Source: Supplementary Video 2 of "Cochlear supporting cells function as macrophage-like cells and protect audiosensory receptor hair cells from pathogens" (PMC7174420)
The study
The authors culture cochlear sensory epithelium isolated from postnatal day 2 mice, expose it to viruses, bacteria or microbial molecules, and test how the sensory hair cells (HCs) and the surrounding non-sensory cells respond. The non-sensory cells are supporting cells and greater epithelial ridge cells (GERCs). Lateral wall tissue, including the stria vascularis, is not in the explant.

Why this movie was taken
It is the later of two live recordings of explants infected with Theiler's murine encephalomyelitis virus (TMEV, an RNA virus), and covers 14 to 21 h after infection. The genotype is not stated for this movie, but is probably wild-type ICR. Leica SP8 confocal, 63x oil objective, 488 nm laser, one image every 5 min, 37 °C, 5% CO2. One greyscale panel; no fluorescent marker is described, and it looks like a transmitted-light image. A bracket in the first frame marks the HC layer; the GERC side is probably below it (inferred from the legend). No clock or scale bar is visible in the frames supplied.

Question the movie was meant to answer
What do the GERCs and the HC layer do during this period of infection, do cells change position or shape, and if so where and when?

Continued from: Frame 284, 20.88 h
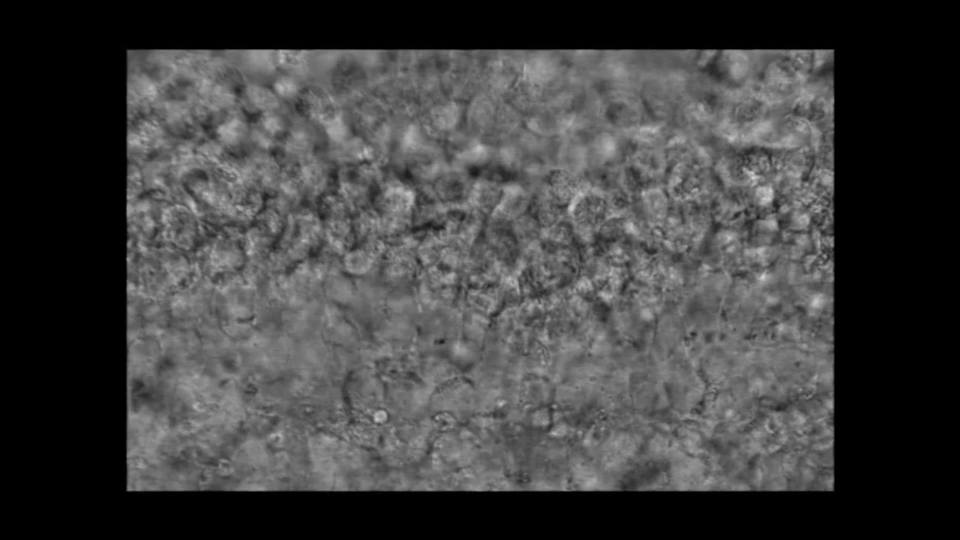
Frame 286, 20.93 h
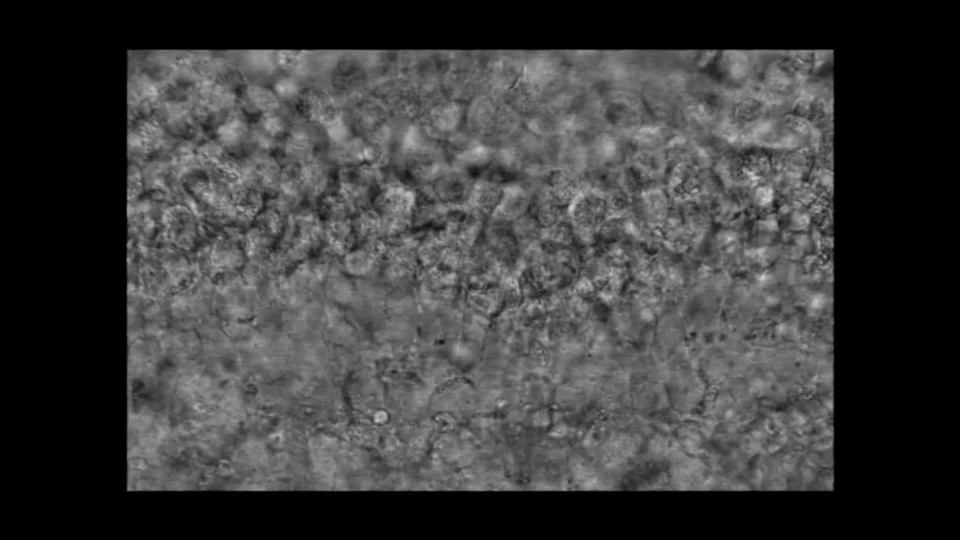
The epithelium does not visibly change between 20.88 and 20.93 h, which is one step to the next acquired image. The scalloped cells, the dark clefts between them and the oblique furrow at the inner border all keep their shape and place, and the small sphere on the GERC side stays sharp. The image as a whole becomes slightly darker and more contrasted, so slightly darker clefts are not a cell response. One step shows that the clefts are stable structures, but not whether slow reshaping has stopped.

The HC layer remains a lumpy, clefted but recognizable band, lying outward of where it was at 16.6 h, beside a GERC sheet that remains continuous. Weakened adhesion or cortical contraction during infection may contribute to the lumpy shape, but culture stress and the shifts in viewed level remain alternatives, and without an uninfected control none can be excluded. No cell was seen to burst. Border tissue moved outward behind the HC layer before 19.8 h and has not moved since, so this movie supports collective outward displacement without proving that GERCs entered the HC layer.

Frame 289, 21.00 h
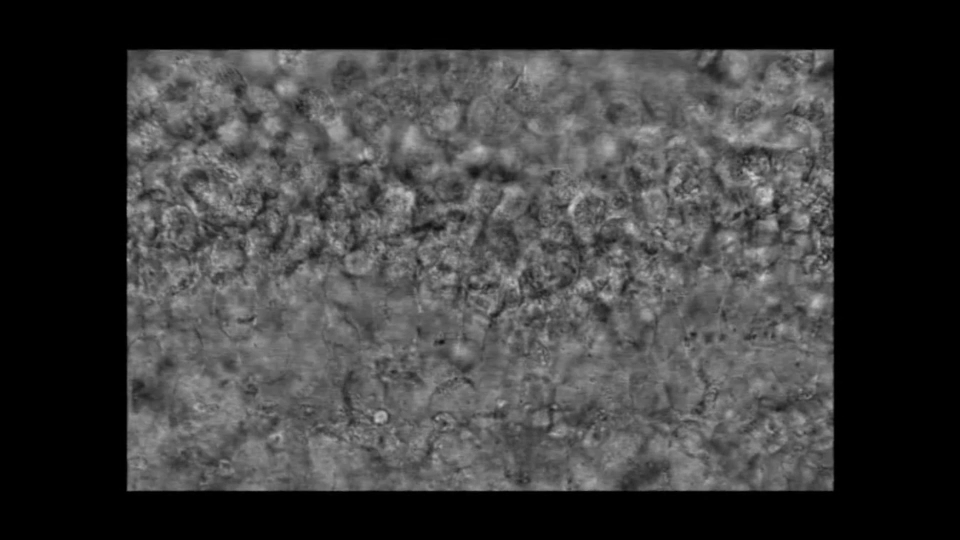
The epithelium shows no visible change in these last four minutes. The scalloped cells of the HC layer, the clefts between them, the furrow at the inner border and the small sphere on the GERC side all match down to fine granules. Living cells usually show some organelle movement over minutes, so these frames are probably one acquired image held at the end of the movie. The match therefore says nothing about whether the cells are alive or whether reshaping has stopped.

At 21 h, the lumpy HC layer still borders a continuous GERC sheet, and both hold the positions reached by about 19.8 h. Testing whether infection moves this tissue, and whether GERCs crawl over the HCs or are carried along behind them, would need labelled GERCs, imaging through depth and an uninfected control.

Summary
The cochlear epithelium depends on supporting cells to hold hair cells (HCs) in place and seal the surface, with GERCs forming a thick field on the medial side. In similar TMEV-infected explants, supporting cells are infected by 9 h and mostly lost by 16 h, GERCs are infected by about 16 h, and HCs die between 16 and 24 h with little infection of their own (PMC8629241).

At 14.00 h the HC layer was a continuous band beside a closely packed, presumed GERC sheet. By 16.62 h rounded profiles were conspicuous in the band, but nothing had moved steadily. From about 16.87 h the HC layer moved outward, away from the GERC side, quickly at first, slowly at 17.5-18.1 h, then quickly again until about 19.8 h. It moved about one and a half cell diameters, the inner border nearly one, and the far GERC side almost none. Meanwhile repeated changes in height, tilt or focus exposed different levels: cross-band streaks, rounded bodies at 17.52 h, a regular cell row at the border at 18.62 h, then crowded granular cells by 20.03 h. Movement then stopped, and the layer ended lumpy and clefted but recognizable, with no cell visibly bursting. The closing frames repeat one image.

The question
The movie answers it partly. Cells did change position: the HC layer and border tissue shifted outward between about 16.87 and 19.8 h, while far GERC-side bodies stayed fixed. By 20.03 h, tissue from the GERC side of the border occupied the inner part of the strip the HCs had left. This is the direction expected of GERC migration, but the HCs moved farther than the border cells, so at the level followed it looks like a collective shear. GERC entry into the layer, or spread over it at another depth, is neither shown nor excluded. Shape change is less certain: the granular, clefted look came largely with changes of level, and the late darkening of the clefts matched a general rise in contrast. Without labels or an uninfected control, no change can be assigned to infection or to one cell type.

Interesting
The epithelium moved as a gradient, most in the HC layer and least in the far GERC sheet (16.87-19.8 h). Loss of supporting cells could have released the band, GERCs could have pushed or been pulled behind it, or the cut edge could have curled. Confidence in the displacement is high and in its cause low; tilt could add to it. Labelled GERCs and HCs imaged through depth, with myosin inhibition and an uninfected control, would separate these.

The movement began at about the time GERC infection and HC death start in similar explants, and ended abruptly at about 19.8 h. This could be coincidence, exhaustion of a mechanical pull, or loss of cell motility. Confidence is low. Timing the movement against viral antigen and a death dye in several explants would test the link.

Crowded granular cells filled the HC layer and border by 20.03 h beside a smooth near-GERC strip. They could be GERCs that came in or lie on top, HCs and supporting cells with blebs or vacuoles, or a different level. Small, pale-centred bodies farther into the GERC side could be apoptotic fragments, shed cells or debris. Confidence is low to moderate. Annexin V, caspase and lysosomal markers, with labelled GERCs, could show which cells die and whether neighbours take up the remains.

